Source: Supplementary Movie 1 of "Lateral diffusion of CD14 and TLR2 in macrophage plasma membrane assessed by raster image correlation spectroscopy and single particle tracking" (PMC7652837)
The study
The authors measure how two receptors, TLR2 (transmembrane) and CD14 (GPI-anchored), move sideways in the plasma membrane of live RAW 264.7 mouse macrophages, using two fluorescence methods.

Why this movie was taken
It is raw data for single particle tracking. A live cell on a glass-bottom dish is imaged by TIRF microscopy, which shows only the basal membrane close to the glass. Red: TLR2, labelled with an anti-TLR2 antibody carrying Alexa Fluor 647 (stained at 4 °C for 1 h, then washed). Green: fluorescent microspheres (0.17 µm) fused to the glass as fiducial markers for drift correction. No stimulus is described. Imaging was at 37 °C. Single panel, two colours overlaid; 300 frames, 60 ms per frame (16.7 fps), about 18 s in all. Pixel size 97 nm, so the field is about 49 × 46 µm if the file keeps the original pixels. No clock or scale bar is printed.

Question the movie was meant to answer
How do TLR2 particles in the basal membrane behave over time, and how, if at all, do they move relative to the fixed beads?

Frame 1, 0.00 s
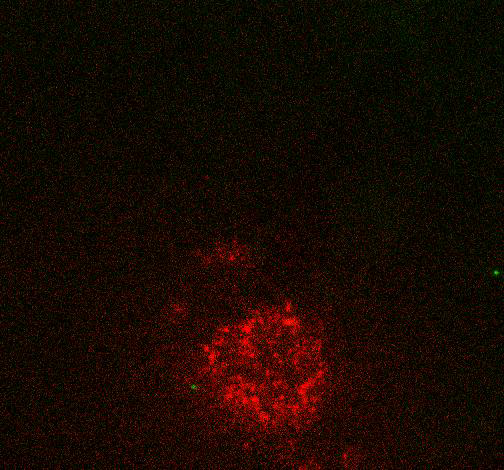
A resting RAW 264.7 macrophage is pressing its underside against the glass and displaying TLR2 there, the receptor it uses to sense bacterial lipoproteins. TLR2 crosses the membrane once and, on binding ligand, pairs with TLR1 or TLR6 to start MyD88 signalling. How readily it meets partners, including the lipid-anchored co-receptor CD14, depends on how it moves sideways; in other cells, cortical actin, membrane nanodomains and clustering are known to restrict such movement. Labelling in the cold should have marked mainly surface receptors, although a bivalent antibody could itself pair some of them, and warming to 37 °C lets endocytosis resume.

TLR2 is now spread unevenly over a roughly round adhesion footprint about 12 µm across, with dense patches and short ridges toward its margin and sparser signal in the middle. Because TIRF lights only the membrane nearest the glass, these patches could be receptor clusters, folds, or places of tighter contact. Fainter patches outside the footprint probably mark other contacts of this cell or its neighbours. Label is too crowded in the bright patches to separate single receptors. Two glass-bound beads, one just beside the footprint and one far from it, provide the fixed reference; one frame says nothing yet about mobility.

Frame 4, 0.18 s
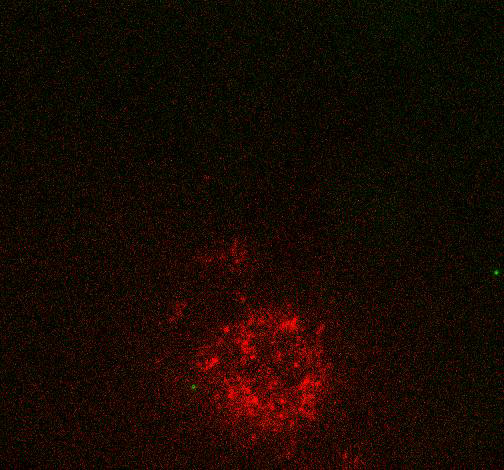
Within 0.18 s the macrophage keeps its broad TLR2 landscape while the receptors' fine arrangement changes. The dense patches near the far margin, in the inner region and along the near edge stay within a few tenths of a micrometre of where they were, but their grain and outlines differ in every frame. Both beads hold position, so stage drift does not explain this.

A membrane receptor diffusing at about 0.1 µm²/s, a plausible rate for a transmembrane protein, would wander roughly 0.3 µm in this time. That is enough to reshuffle labels inside a micrometre-sized patch without dissolving it. Small vertical movements of the membrane in the TIRF field, and photon noise, could give similar flicker.

Two changes outlast a single frame: the patch at the margin nearest the closer bead gathers into a compact oblique streak, and a small TLR2 spot appears just outside the footprint at 0.12 s and is still there, fainter, at 0.18 s. The spot could be a cluster moving in or membrane touching down.

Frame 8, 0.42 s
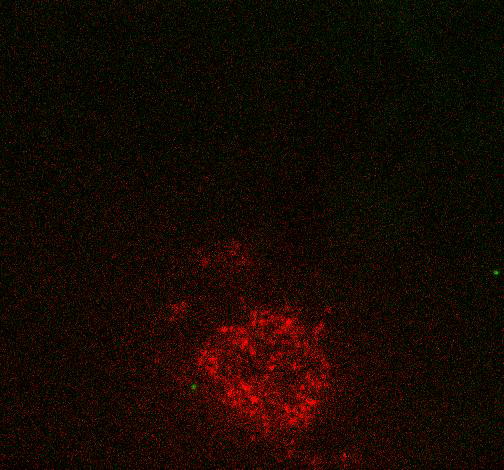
The macrophage keeps TLR2 in the same broad domains while the labels within them continue to rearrange, so the receptor landscape still outlives its fine detail. Patches in the inner region, along the near edge and at the far margin remain recognisable at 0.42 s, although the far-margin patch loses its compact bright core. Both beads stay put.

The oblique streak near the closer bead did not last: by 0.24 s it is a looser group, and by 0.42 s its signal lies more along the margin. The streak's shape was probably a chance alignment of labels, but that margin as a whole gains about a tenth in signal while the footprint as a whole dims by about a tenth, so local label or membrane contact is increasing there.

At 0.1 µm²/s, unrestrained receptors would begin to blur a patch of 0.5 µm radius in roughly 0.6 s. Survival so far therefore cannot separate free diffusion from confinement. Patches lasting several seconds would favour slow or trapped clusters, continual receptor exchange, or lasting folds and close contacts of the membrane.

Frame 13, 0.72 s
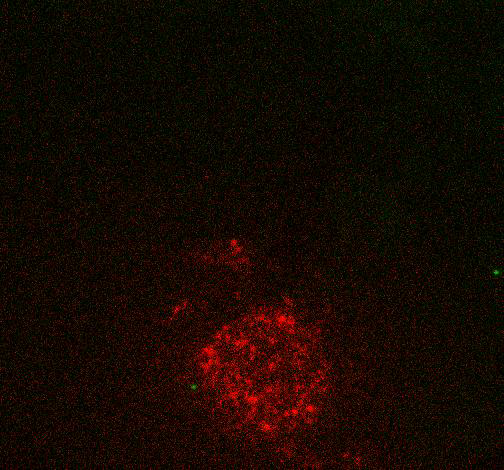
TLR2 is now showing two behaviours within one footprint: a few compact spots hold position while the label around them loosens. A spot inside the near edge has been at the same place, to within about 0.15 µm, in every frame since the start, against motionless beads; free diffusion at 0.1 µm²/s would carry a receptor about 0.5 µm over these 0.72 s. A weaker spot close to the footprint's centre stays within about 0.2 µm from 0.36 s. They hint at slower clusters, perhaps antibody-linked or corralled by actin, although receptor exchange at a fixed membrane contact could look the same.

The broader patch around the near-edge spot thins by 0.72 s, and the whole footprint has lost about 14% of its signal, so bleaching probably adds to any spreading or slight membrane lift. The margin beside the closer bead goes the other way and brightens by about a tenth. The small spot just outside the footprint fades by 0.54 s, probably a brief contact or passing cluster. The two outlying contacts remain: the larger gathers a compact focus and the smaller shows a short streak at 0.72 s.

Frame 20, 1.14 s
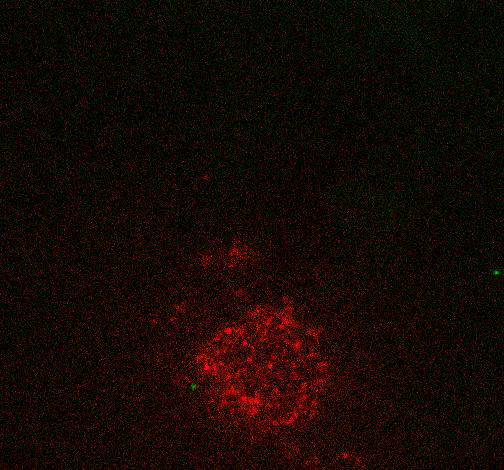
The macrophage now holds TLR2 at certain sites for longer than simple spreading would predict. The spot inside the near edge is still within about 0.15 µm of its first position at 1.14 s, and the weaker central one keeps its site within about 0.3 µm with varying contrast, while both beads stay still. Unrestrained receptors diffusing at 0.1 µm²/s would wander about 0.4 µm over this interval and 0.7 µm since the start. This strengthens the case for slow or trapped clusters, although receptors exchanging through a fixed fold or contact still fit. In other work the transmembrane lectin CD93 is held in membrane cages for hundreds of milliseconds to a few seconds (PMC5057110).

Elsewhere the receptors keep rearranging. The margin beside the closer bead gathers label into a compact focus from 0.84 s that weakens by 1.14 s, and the far-margin patch grows more diffuse. The larger outlying contact loses its compact focus by 1.14 s while the contact itself remains. The footprint as a whole has dimmed by about a fifth since the start, most simply through bleaching, with spreading or membrane lift adding locally.

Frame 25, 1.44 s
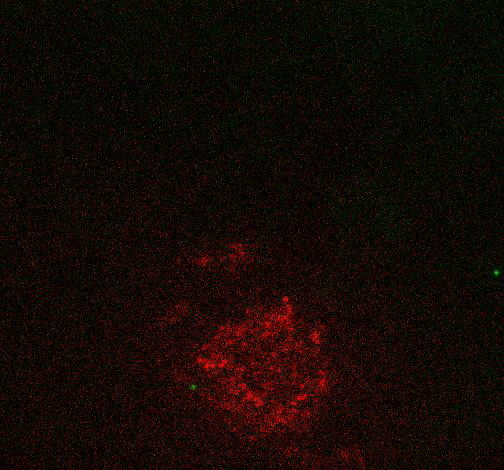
The macrophage's TLR2 signal is now fading quickly over the whole footprint, to about 70% of its starting level by 1.44 s, and the centre and rim fade alike, as bleaching would produce. The margin beside the closer bead falls faster, losing about a third of its signal within 0.3 s, so the membrane there has probably lifted slightly or its labels have spread as well.

Fixed sites survive this loss. The near-edge spot keeps its place to 1.38 s, though the patch around it is more fragmented. A spot inside the margin facing the distant bead stays within about 0.1 µm of one place until roughly 1.32 s, then loses contrast instead of visibly moving away, as would happen if a slow cluster dispersed, bleached or left the TIRF field. The central site drops out at 1.32 s, is filled again at 1.38 s and is faint at 1.44 s.

At the edge facing the outlying contacts, a small TLR2-rich point keeps its site, with a short radial streak below it clearest at 1.38 s. A margin patch facing the distant bead also brightens from 1.32 s and lasts to 1.44 s. Both are probably folds or closer contacts, though receptor clustering remains possible. The outlying contacts and the beads stay where they were.

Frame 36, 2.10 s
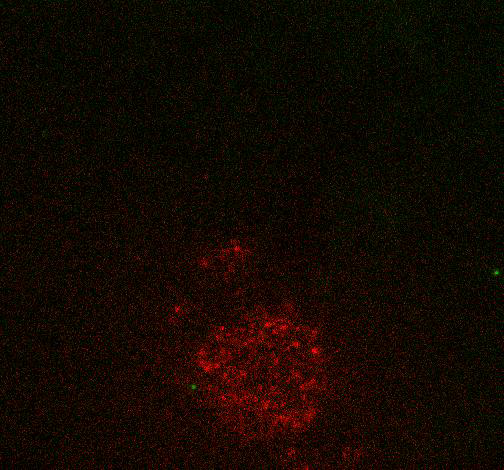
The macrophage now presents TLR2 as separate small spots on a footprint that has lost almost 40% of its starting signal, and several spots hold their places. The one inside the near edge stays until 2.04 s, having moved no more than about 0.4 µm since the movie began, and within 0.15 µm until 1.38 s; free diffusion at 0.1 µm²/s would give about 0.9 µm in 2 s. A spot inside the margin facing the distant bead is back from 1.50 s at the site where it lost contrast, within about 0.15 µm. A central spot stands out from 1.68 to 2.04 s and shifts about half a micrometre as it weakens. Slow clusters or fixed membrane sites fit these better than free receptors do, though the crowding means that labels may be replacing one another.

The margin beside the closer bead, dimmest near 1.5 to 1.7 s, regains about a third of its signal by 2.04 s while the footprint as a whole keeps fading. Bleaching cannot do this, so membrane returning to the glass or unbleached receptors arriving must contribute. At the margin facing the distant bead, one spot holds near one place, while another seems to shift about 0.8 µm toward it between 1.86 and 2.10 s, either as one faster cluster or as different labels appearing in turn. The point facing the outlying contacts fades after 1.56 s. The beads stay still.

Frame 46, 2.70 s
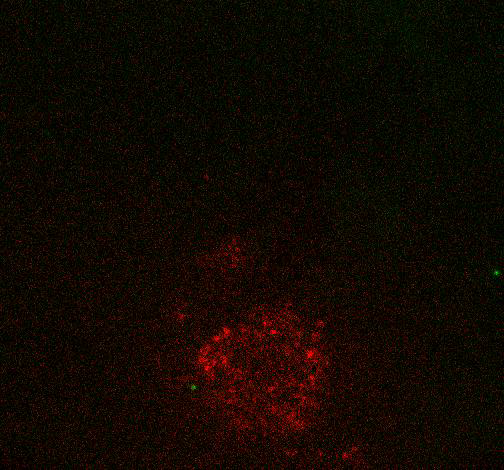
The macrophage is keeping TLR2 concentrated along its margin for longer than individual labels can be followed. The patch beside the closer bead keeps its brightness throughout while the centre goes on dimming, and one site within it has been filled, usually within about 0.2 µm, since about 1.6 s. Free diffusion at 0.1 µm²/s would give nearly 0.7 µm over that time, so a slow cluster or a fixed contact holds TLR2 there. A smaller spot along the same margin toward the outlying contacts stays within about 0.5 µm, which over 0.6 s free diffusion could also allow.

At the margin facing the distant bead, the compact spot weakens after 2.22 s, a broader patch is there by 2.52 s, and a focus returns near the old site by 2.70 s. Refilling of a fixed fold or contact fits this better than one immobile cluster; the gap also weakens my earlier reading of a single fast cluster. The focus at the margin opposite the outlying contacts is tight from 2.40 to 2.58 s, then spreads or dims.

The small outlying spot also weakens after 2.28 s, leaving a fainter signal about 0.8 µm away, perhaps through dispersal, membrane lift or bleaching. The beads stay still.

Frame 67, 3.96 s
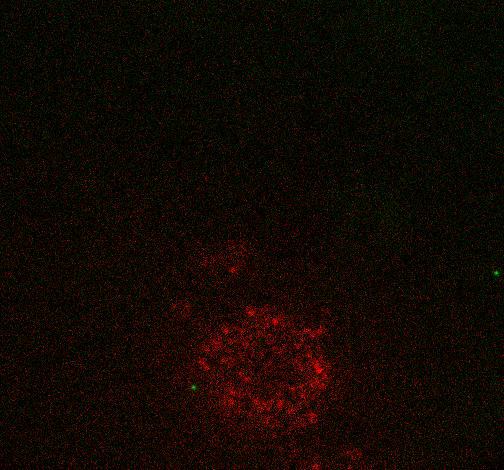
The macrophage holds TLR2 at two opposite margins for about a second, then loses much of one while the other only shifts its focus. The patch beside the closer bead stays dense until 3.54 s, narrows to a strip along the edge by 3.72 s, and by 3.90 s has lost nearly half its signal, leaving scattered spots at 3.96 s. The opposite margin keeps its brightness, so bleaching alone does not explain this loss. Free diffusion at 0.1 µm²/s would need a few seconds to empty a patch about 2 µm wide, so the membrane there probably lifted slightly from the glass, with spreading contributing.

At the margin facing the distant bead, a focus keeps its site within about 0.35 µm from 2.70 s onward. At 3.72 s a second focus is present about 1.5 µm away, toward the outer edge, while the first remains, and by 3.96 s the second dominates. Their coexistence suggests one site fading as another fills, not a travelling cluster.

The outlying contacts persist with changing detail, and the beads stay still.

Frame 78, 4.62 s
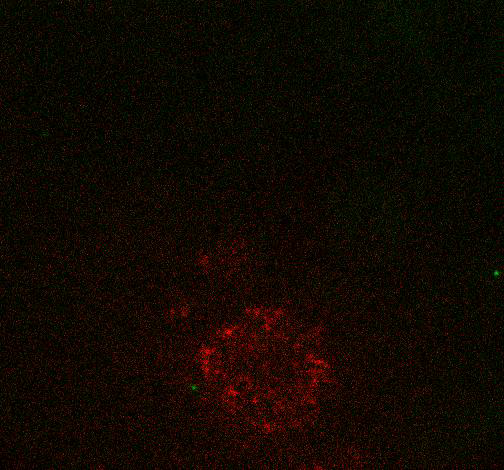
The macrophage is partly restoring TLR2 signal along the margin beside the closer bead. Spots reappear by 4.32 s, form a short strip at 4.38 s, loosen at 4.50 s and stand out again at 4.62 s. The strip gains about a quarter on its low point, winning back roughly a third of what it lost, while the footprint as a whole fades further. Bleaching cannot reverse this, and at 0.1 µm²/s receptors would wander only about 0.4 µm in 0.36 s. Membrane settling back onto the glass is the likelier cause, with unbleached receptors arriving from just outside the illuminated membrane, and local rearrangement, also possible.

At the margin facing the distant bead, the dominant patch stays within about a micrometre to 4.50 s with varying brightness, then loosens. A focus on the margin toward the outlying contacts is brightest at 4.50 and 4.62 s and has kept within about 0.3 µm of one site since about 3.6 s, where free diffusion would give about 0.6 µm. The interior becomes sparser by 4.62 s, leaving a more ring-like TLR2 pattern, through tighter contact at the rim or faster net loss of label at the centre.

The small outlying contact sharpens again from 4.32 s, another sign that sites outlast their labels. The beads stay still.

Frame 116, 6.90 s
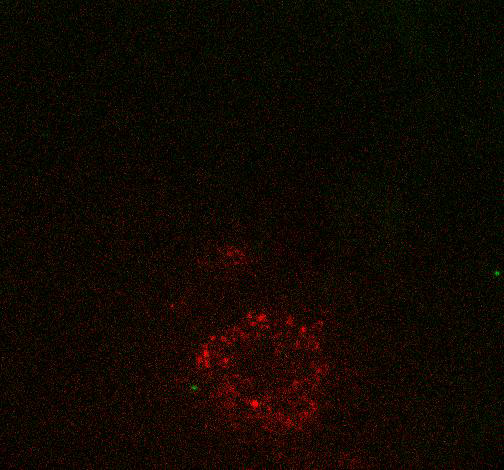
The macrophage's TLR2 now separates into a bright rim around a sparse centre. Between 4.62 and 6.90 s the centre loses about a third of its remaining signal while the rim loses none, so fading is no longer uniform. Over 2.3 s, receptors spreading freely at 0.1 µm²/s would wander almost 1 µm, enough to noticeably broaden a narrow band, yet the rim outlasts the spots composing it. Lasting close contact, membrane curving upward at the rim, or unbleached receptors entering at the edge while the centre bleaches could each explain this; slow or confined clusters may add to it.

Inside the near edge, a TLR2-rich spot is sharp at 5.40 s, indistinct at 5.76 s, and back by 5.88 s. From 6.24 to 6.90 s it stays within about 0.4 µm and becomes the brightest of all, close to the site that held a spot for the first 2 s. One slow cluster moving vertically in the TIRF field, or fresh receptors filling one site, could explain this. A patch inside the margin beside the closer bead is strongest at about 5 s and disperses by 5.76 s, while that margin persists. The beads stay still.

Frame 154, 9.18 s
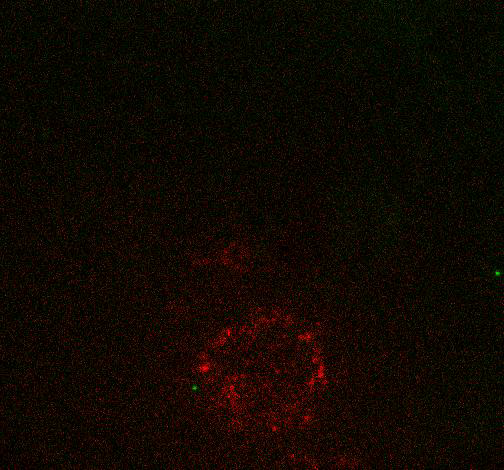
The macrophage keeps its TLR2-rich rim while the labels composing it turn over and the footprint dims by about a quarter, with the near edge losing about a third. Its brightest spot, inside that edge, stays within about 0.2 µm from 6.90 to 7.26 s, then is no longer distinct by 7.68 s. Free diffusion at 0.1 µm²/s would give about 0.4 µm over 0.36 s, so this was probably a slow cluster that dispersed, bleached or rose out of the TIRF field. Endocytosis is possible but cannot be seen here.

The margin facing the distant bead recovers strongly: from its low point near 8.4 s its signal about doubles by 9.06 s, led by a compact cluster that stands out from 8.76 s. A second focus farther along that margin, present from 8.40 s, remains within about 0.6 µm. Beside the closer bead, the margin loosens at 7.68 s, returns as a chain of spots by 8.04 s, dims again near 8.9 s and carries a compact focus by 9.18 s. Such reversals cannot be bleaching and support lasting contacts or folds that approach the glass again, or that are refilled with unbleached receptors.

The larger outlying contact brightens into a short streak at 7.68 s, then becomes diffuse. The beads stay still, and the gradual dimming probably includes bleaching.

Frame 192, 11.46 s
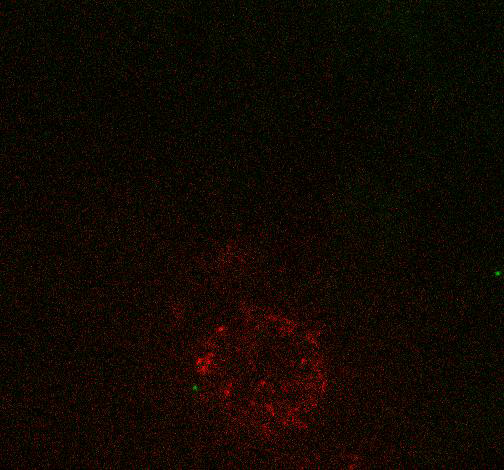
The macrophage keeps its TLR2 rim while different stretches of it gain and lose signal, so contact sites again outlast the labels in them. Beside the closer bead, the focus weakens by 9.96 s, reappears as a looser patch at 10.32 s, is faint at 10.68 s, and is a bright cluster again by 11.46 s. The margin facing the distant bead is compact and bright at 10.68 s, just when the bead side is faint, then fades by 11.46 s. Neither global focus change nor bleaching explains such opposite changes; local membrane undulation, receptor rearrangement, or both probably do.

Along the near edge, label gathers from 9.54 s, stands out as two foci about 3.5 µm apart at 10.32 s, then spreads into scattered spots. This recovery means bleaching was not the main cause of the dimming there that I noted at 9.18 s.

The larger outlying contact sharpens at 9.96 and 10.68 s, then becomes faint. The beads stay still.

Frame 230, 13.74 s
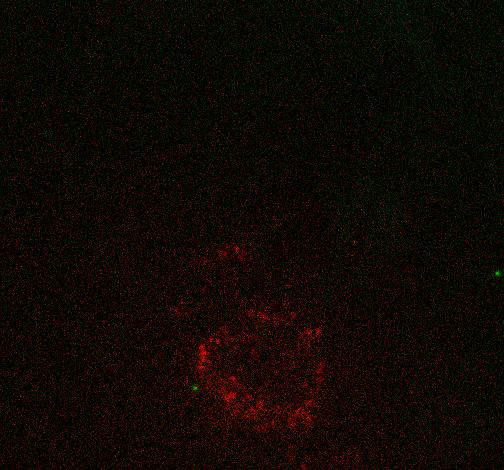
The macrophage still concentrates TLR2 at its rim, and by 13.74 s the rim is strongest beside the closer bead and along the near edge, while the centre has become sparser. Beside the bead, receptors pass from a bright arc at 11.82 s to a chain at 12.24 s and separate spots at 12.60 s. One site in that margin stays TLR2-rich within about 0.2 µm until about 13.1 s, roughly 1.5 s in all, where free diffusion at 0.1 µm²/s would give nearly 0.8 µm. The margin around it weakens by 13.38 s, then forms a strip again within 0.36 s. Diffusion covers only about 0.4 µm in that time, so membrane re-approaching the glass, with local rearrangement, probably explains this further recovery.

Between that margin and the near edge, scattered label becomes a nearly continuous band at 13.74 s, while the margin facing the distant bead stays patchy, with a bright focus only briefly at about 13.5 s. Such uneven change argues against focus alone. Two foci at opposite ends of that patchy margin keep recurring within about 1 µm from 11.82 s. Free diffusion allows about 0.9 µm, so their position cannot prove trapping, but repeated refocusing favours lasting sites or slow clusters.

Both outlying contacts persist, and the beads stay still.

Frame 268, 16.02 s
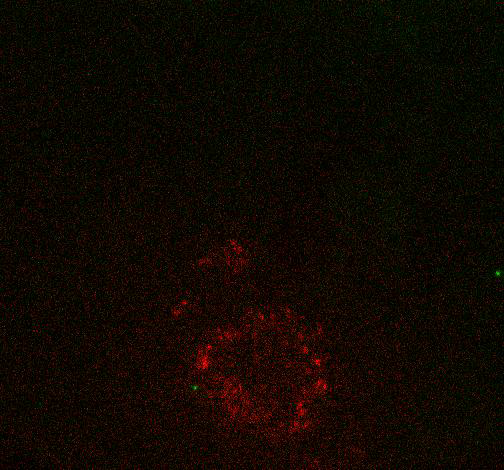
The macrophage keeps its TLR2 rim, and the band toward the near edge now yields one of the clearest stationary spots of the movie. The band breaks into patches by 14.52 s, and one of them condenses into a bright focus that stays within about 0.25 µm from 14.94 to 16.0 s. Free diffusion at 0.1 µm²/s would give about 0.65 µm, so a slow cluster, or receptor exchange at a fixed contact, fits. At 16.02 s the band looks diffuse again but has lost no signal overall.

The margin facing the distant bead gains a focus at 14.52 and 14.88 s, dims at about 15.1 s, then broadens and carries a row of foci by 16.02 s. This independent change again points to local membrane undulation or receptor rearrangement rather than bleaching. Beside the closer bead TLR2 stays present, but its spots at 14.88 and 15.24 s are separated by frames in which the brightest label lies elsewhere, so they are flicker or different labels, not one held spot.

The small outlying contact brightens from 14.88 s and its focus wanders by up to about 0.4 µm to 15.66 s, against an expected 0.6 µm, so it is not clearly slow. By 16.02 s two spots about 1 µm apart flank that site, through either splitting or different labels appearing. The beads stay still.

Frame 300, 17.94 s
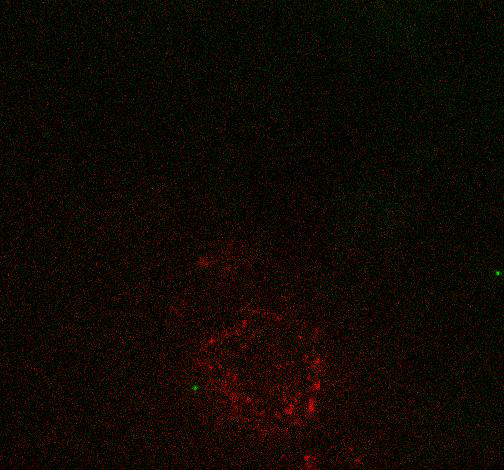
The macrophage ends the movie with its TLR2 rim intact but richer on the opposite side. Beside the closer bead, a dense cluster stays within about 1 µm until 16.98 s, which free diffusion at 0.1 µm²/s would nearly allow, then breaks up by 17.28 s, and the margin has lost about half its signal by 17.7 s. Receptors would wander only about 0.35 µm between 16.98 and 17.28 s, so local membrane lift probably adds to spreading. By 17.94 s only a thin, broken arc remains there, while compact foci sharpen where the margin facing the distant bead meets the near edge, so bleaching alone cannot explain the shift.

Inside the fading margin, one spot keeps its site within about 0.15 µm from 16.74 s to the end, where free diffusion would give about 0.7 µm. At the small outlying contact, the paired spots fade after 16.32 s and return at 17.64 s in a similar arrangement. Both observations favour lasting membrane sites. A separate TLR2 patch beyond the near edge also brightens, probably part of another contact.

The beads have shifted together by only about 0.15 µm over the whole movie, so the receptors' rearrangement belongs to the cell: labels turn over quickly within slower, longer-lived membrane sites. Confinement itself needs single-particle tracks to prove.

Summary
A resting macrophage displays TLR2 on the membrane it presses against glass, where sideways movement affects how often the receptor meets its partners. At 0.00 s, TLR2 covers a footprint about 12 µm across, nearly as dense at the centre as near the margin. Within 0.2 s the labels' fine arrangement changes while the patches persist. Signal falls from the first frame, by about 40% at 2.1 s and 70% by the end, probably mainly through bleaching. Some spots hold their place meanwhile, best of all one inside the near edge from 0.00 to 2.04 s. The margin beside the closer bead dims at 1.5 s and recovers by 2.0 s, then loses nearly half its signal at 3.5–3.9 s and wins back only part by 4.62 s. By 6.90 s the centre has thinned and TLR2 forms a rim. Rim stretches then gain and lose signal independently until 17.94 s, when foci are strongest on the side away from the closer bead. Lasting membrane contacts or folds, holding receptors that rearrange within them, explain this best.

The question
The movie answers this partly. TLR2 particles rearrange within the basal membrane far more than the beads do: both beads shift together by only about 0.15 µm in 18 s. Several spots stay within about 0.15 to 0.25 µm for a second or more (0.00–1.38, 11.52–13.14, 14.94–16.0, 16.74–17.94 s). Crowded labels diffusing freely at 0.1 µm²/s would not be expected to hold a site that tightly for a second, though uniform diffusion at about half that rate sometimes would. The fine pattern also partly survives for many seconds, longer than free diffusion predicts, so slow clusters or fixed membrane sites are present. Other spots appear, fade or seem to shift within a few frames. Crowding, flicker and vertical membrane movement prevent me from linking identities. Diffusion rates, and free versus confined motion, need drift-corrected tracks.

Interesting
First, TLR2 changes from a filled footprint (0.00, 1.14 s) to a rim (6.90, 17.94 s). The centre declines smoothly to about a fifth of its starting signal, while the rim keeps nearly twice that and repeatedly recovers. TIRF may bleach the centre while unbleached receptors enter from the upper membrane, or the centre may lift. At an assumed 0.1 µm²/s they would penetrate about 2.7 µm in 18 s, roughly fitting. The change is clear; its cause is uncertain. Vary laser exposure and co-image a membrane dye.

Second, opposite rim stretches brighten and fade out of step (8.4–9.1, 10.32–11.46 s), and whole stretches about 2 by 5 µm change together more than independent receptors should. This probably reflects local, perhaps actin-driven, undulation or arriving unbleached receptors; confidence is moderate. Protrusions touching the glass can look like clusters in TIRF (PMC11217499), so compare TLR2 with a membrane dye or interference reflection, then inhibit actin.

Third, small contacts beyond the footprint recur at nearly the same places throughout. They may be protrusions, neighbouring cells or label left on glass, though their changing detail argues against the last. I am sure they persist, not what they are. Membrane and actin labelling, with photobleaching recovery, would distinguish these.

